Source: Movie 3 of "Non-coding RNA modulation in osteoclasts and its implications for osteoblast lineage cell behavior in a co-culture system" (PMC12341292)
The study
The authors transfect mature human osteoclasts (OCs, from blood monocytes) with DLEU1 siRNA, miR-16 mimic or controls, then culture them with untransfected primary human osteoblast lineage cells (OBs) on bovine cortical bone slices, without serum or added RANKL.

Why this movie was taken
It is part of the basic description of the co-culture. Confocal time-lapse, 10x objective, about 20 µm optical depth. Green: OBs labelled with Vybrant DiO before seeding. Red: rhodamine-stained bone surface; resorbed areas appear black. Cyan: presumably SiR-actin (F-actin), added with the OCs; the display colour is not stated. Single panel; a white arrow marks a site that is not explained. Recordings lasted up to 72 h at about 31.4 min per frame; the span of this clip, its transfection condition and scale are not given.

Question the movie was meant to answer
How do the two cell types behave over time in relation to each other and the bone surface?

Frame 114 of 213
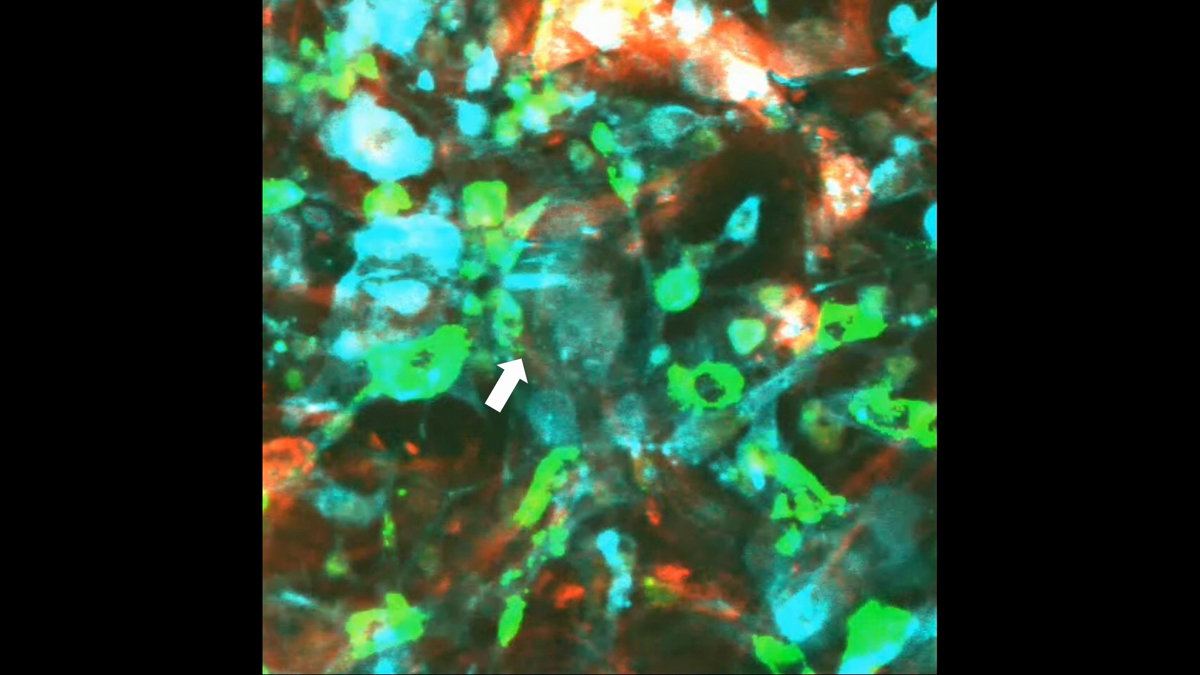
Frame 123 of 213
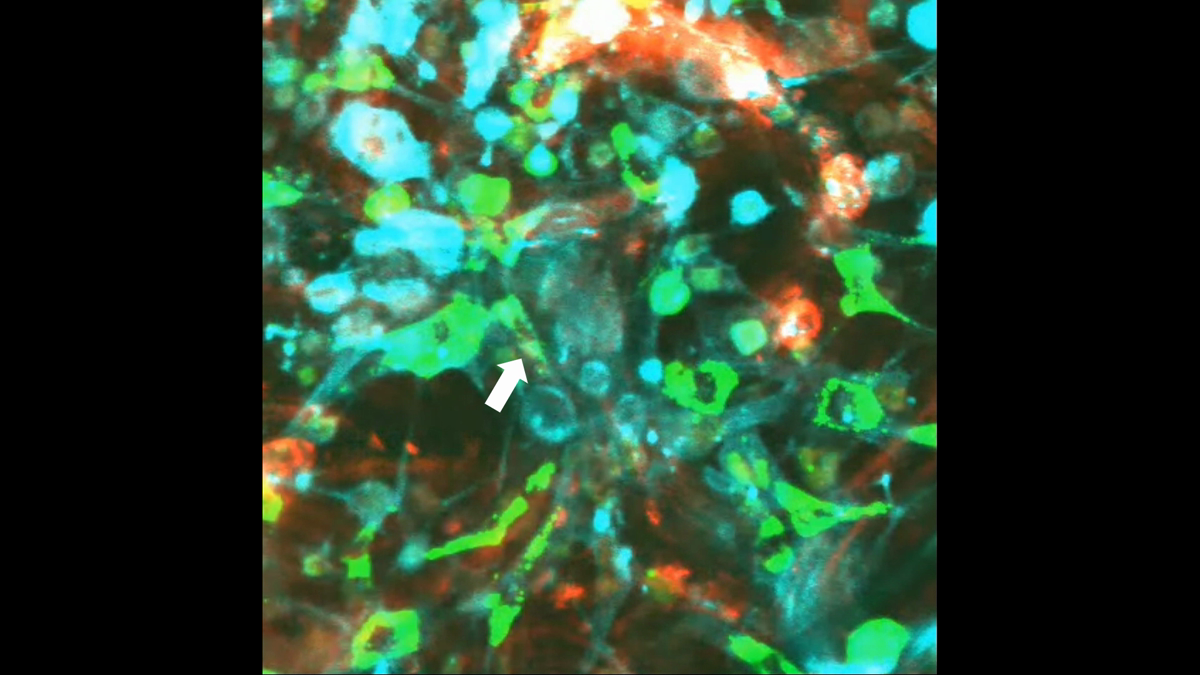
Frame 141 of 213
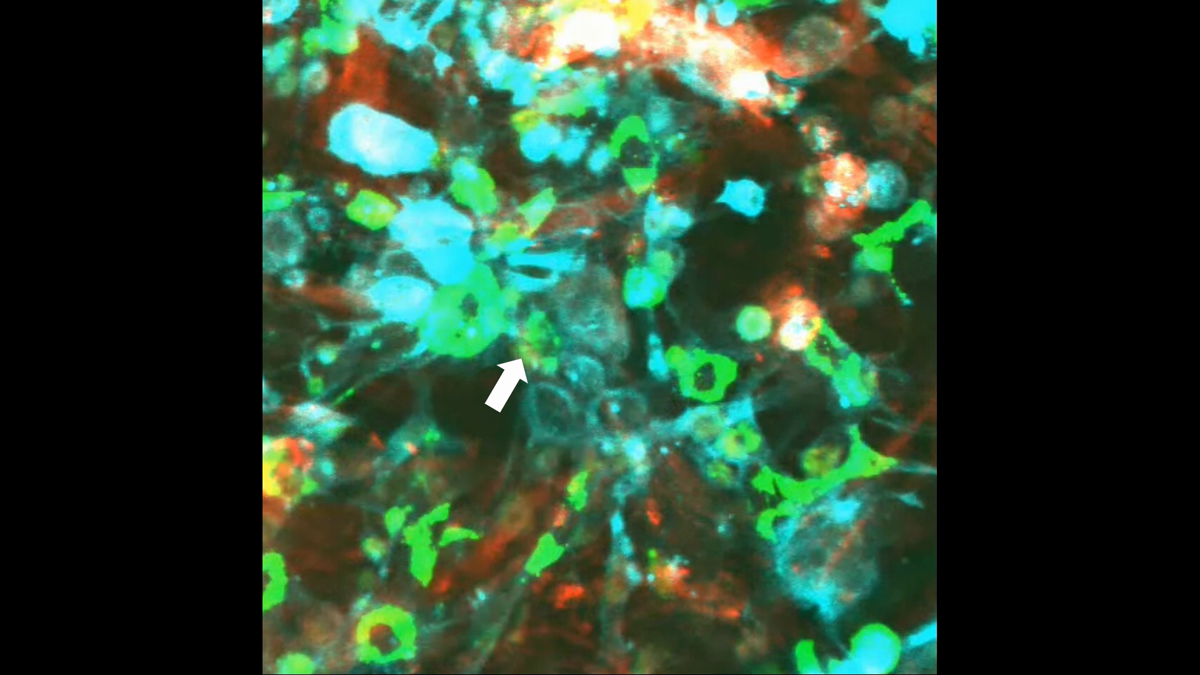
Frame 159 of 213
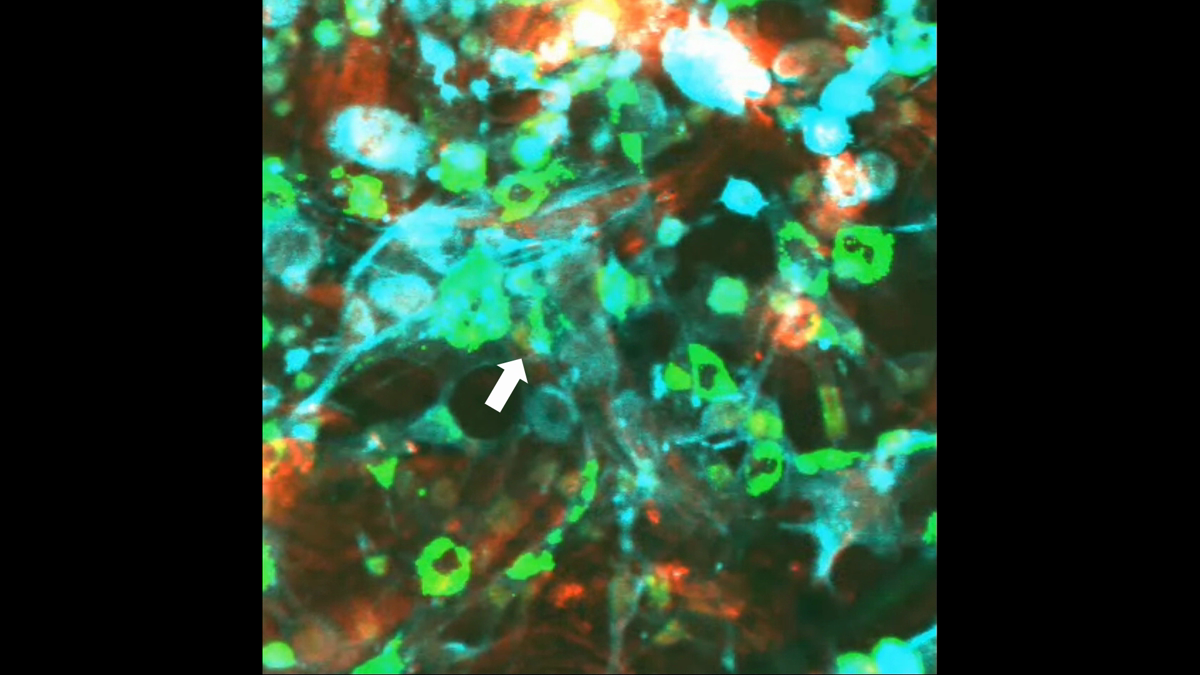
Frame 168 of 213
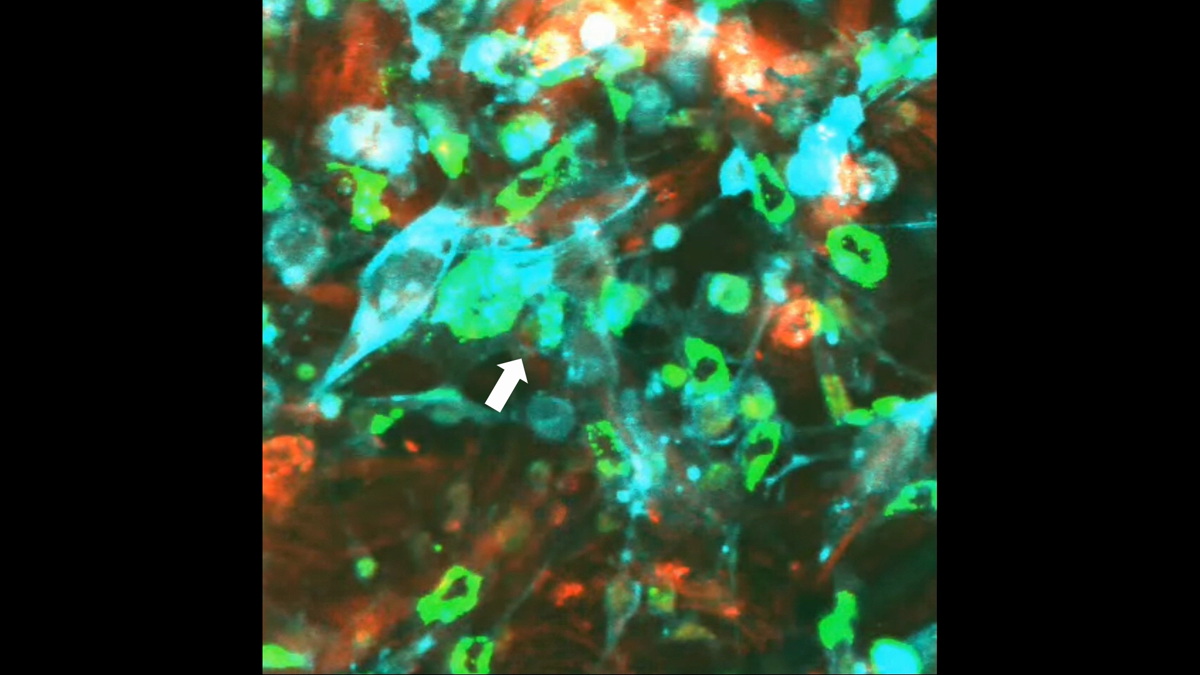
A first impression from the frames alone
An osteoblast lineage cell becomes surrounded, then nearly covered, by osteoclast-associated actin. Seen: a well-spread DiO-labelled cell moves toward the neighbour's actin lobes (112-128) and settles against them. From 144 cables radiate around it. It turns angular and stays put (155-176), then actin covers most of its DiO area (181-187). Inference: the osteoclast may be overriding, enclosing or engulfing a living osteoblast lineage cell, which goes beyond brief contact. Alternatively, the cables are the osteoblast lineage cell's own stress fibres, and the notes assign them to the wrong cell. Either answer changes the reading of the late contractile phase.

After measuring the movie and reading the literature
Bone cell beside osteoclast stays intact and mobile
One bone-lineage cell that seems to vanish under actin late in this movie is still whole in a green-only movie of the same field, where it spreads and moves for about 6 more hours until it reaches the picture edge, so there is no sign it was eaten.

What could not be tested comes first: there is no depth information, no osteoclast membrane, nuclear or lysosome label, and no actin channel after frame 187. Ownership of the actin is therefore inferred. Everything below concerns 1 cell in 1 field.

The first reader saw an osteoblast lineage cell (OB) move to a collapsed osteoclast, stop, and become nearly covered by actin, and asked whether it was being engulfed. The paper's Movie 1, a DiO-only clip cited for proliferation, turns out to be the same field: 62 of 62 distinct images match at the same index. It gives a clean DiO channel and later images.

Approach and arrest are real: the mean step falls from 14.7 to 6.6 to 4.7 pixels per image. So is the local actin rise: median blue inside the DiO outline climbs from 113 at frame 111 to 236 at frame 187, while the median of other OBs stays at 54-85.

'Covered' misleads. Green is near display ceiling in both DiO and cyan pixels, so added actin recolours the cell without removing its DiO. 'Surrounded' is half true: bright actin lies outside the upper half, but the lower half has none.

Movie 3 stops just before the answer. In all 11 further images before the clip edge cuts it, about 6 h, the cell is one intact DiO body. It re-spreads from 5,137 to about 6,000-6,600 pixels, later 8,250, and moves half a diameter. Engulfment is very unlikely, although brief enclosure and release cannot be strictly excluded without depth.

Whose actin is it? SiR-actin stays in the shared medium, and a paper using this co-culture says that it stains OBs too. In the last image the actin steps by 105 grey levels at the cell's border, above the 95th percentile (62) of 404 other OB observations. Against this, the step was only 0-43 in earlier sampled images, and brightening began beside the upper-right cables. I favour the OB's own actin plus abutting cables, about 60%, over partial overlap by the osteoclast, about 33%.

The source paper cites Movie 3 for OBs closely interacting with osteoclasts and reports direct contact; the figures and supplements viewed do not show this event, and three supplements remain unopened. Contact itself is known. What is left is one cell's unusual actin brightening, without a control or repeat. The useful result is a caution: cyan in this overlay is not an osteoclast marker, and Movie 1 should be read beside Movie 3.

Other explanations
1. Temporary partial overlap by an osteoclast edge, or the OB going under or over it. For: actin continuous with upper-right cables, brightening first at the upper-right rim (198 at frame 162, 244 at 174); the border step stays low (0-43) until the last image. Against: lower border sharp at frame 187. About 33%, may be mixed with the lead.

2. Engulfment, enclosure or killing. For: actin rise, about 20% area loss, both upper quadrants bright. Against: lower half without a rim; single intact body that re-spreads and moves in 11 of 11 later images. About 3%. Brief enclosure followed by release is not strictly excluded without z.

3. Display artefact. For: additive overlay with saturated green explains the apparent DiO disappearance. Against: the blue rise is cell-specific and graded. Explains the 'covered' look only.

4. The cell is a DiO-bearing macrophage or osteoclast. For: unusually strong actin. Against: OB-like migration with a dotted trail. Internal voids vary in number and no marker exists, so only judged low, about 5%; this identity question overlaps the others.

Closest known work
Nearest, PMC12266958 (passages opened): same human OC/OB co-culture, DiO and SiR-actin on rhodamine bone. Same: frequent OB-OC interaction, and the statement that SiR-actin also stains OBs so that their circumference shows. Differs: cathepsin K inhibitors and occupancy statistics; no single-cell account of actin brightening over an OB in the passages read.
PMC5775424 (passages opened): intravital mouse imaging of limited direct mature OB-OC contact, with contacting OCs non-resorptive. Same: direct contact. Differs: in vivo, no actin label, no engulfment in the passages read.
PMC5482982 (listing only): OCs moving while resorbing; not used as a test.
Left as new: one OB's strong actin brightening during a parked contact. Searches for osteoclasts engulfing living bone cells gave no direct precedent, but they match titles and abstracts only.

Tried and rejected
DiO loss from G minus B in Movie 3: display mixing. Global actin brightening: other OBs flat. Movie 2 as control: no green label. Movie 1 as an independent repeat: same field. Claim of survival for the full 23 later images (about 12 h): withdrawn, the cell is cut by the clip edge from u73. Sharp DiO border as proof of own actin: downgraded, strong only in the last image. No absolute sizes; scale unknown.

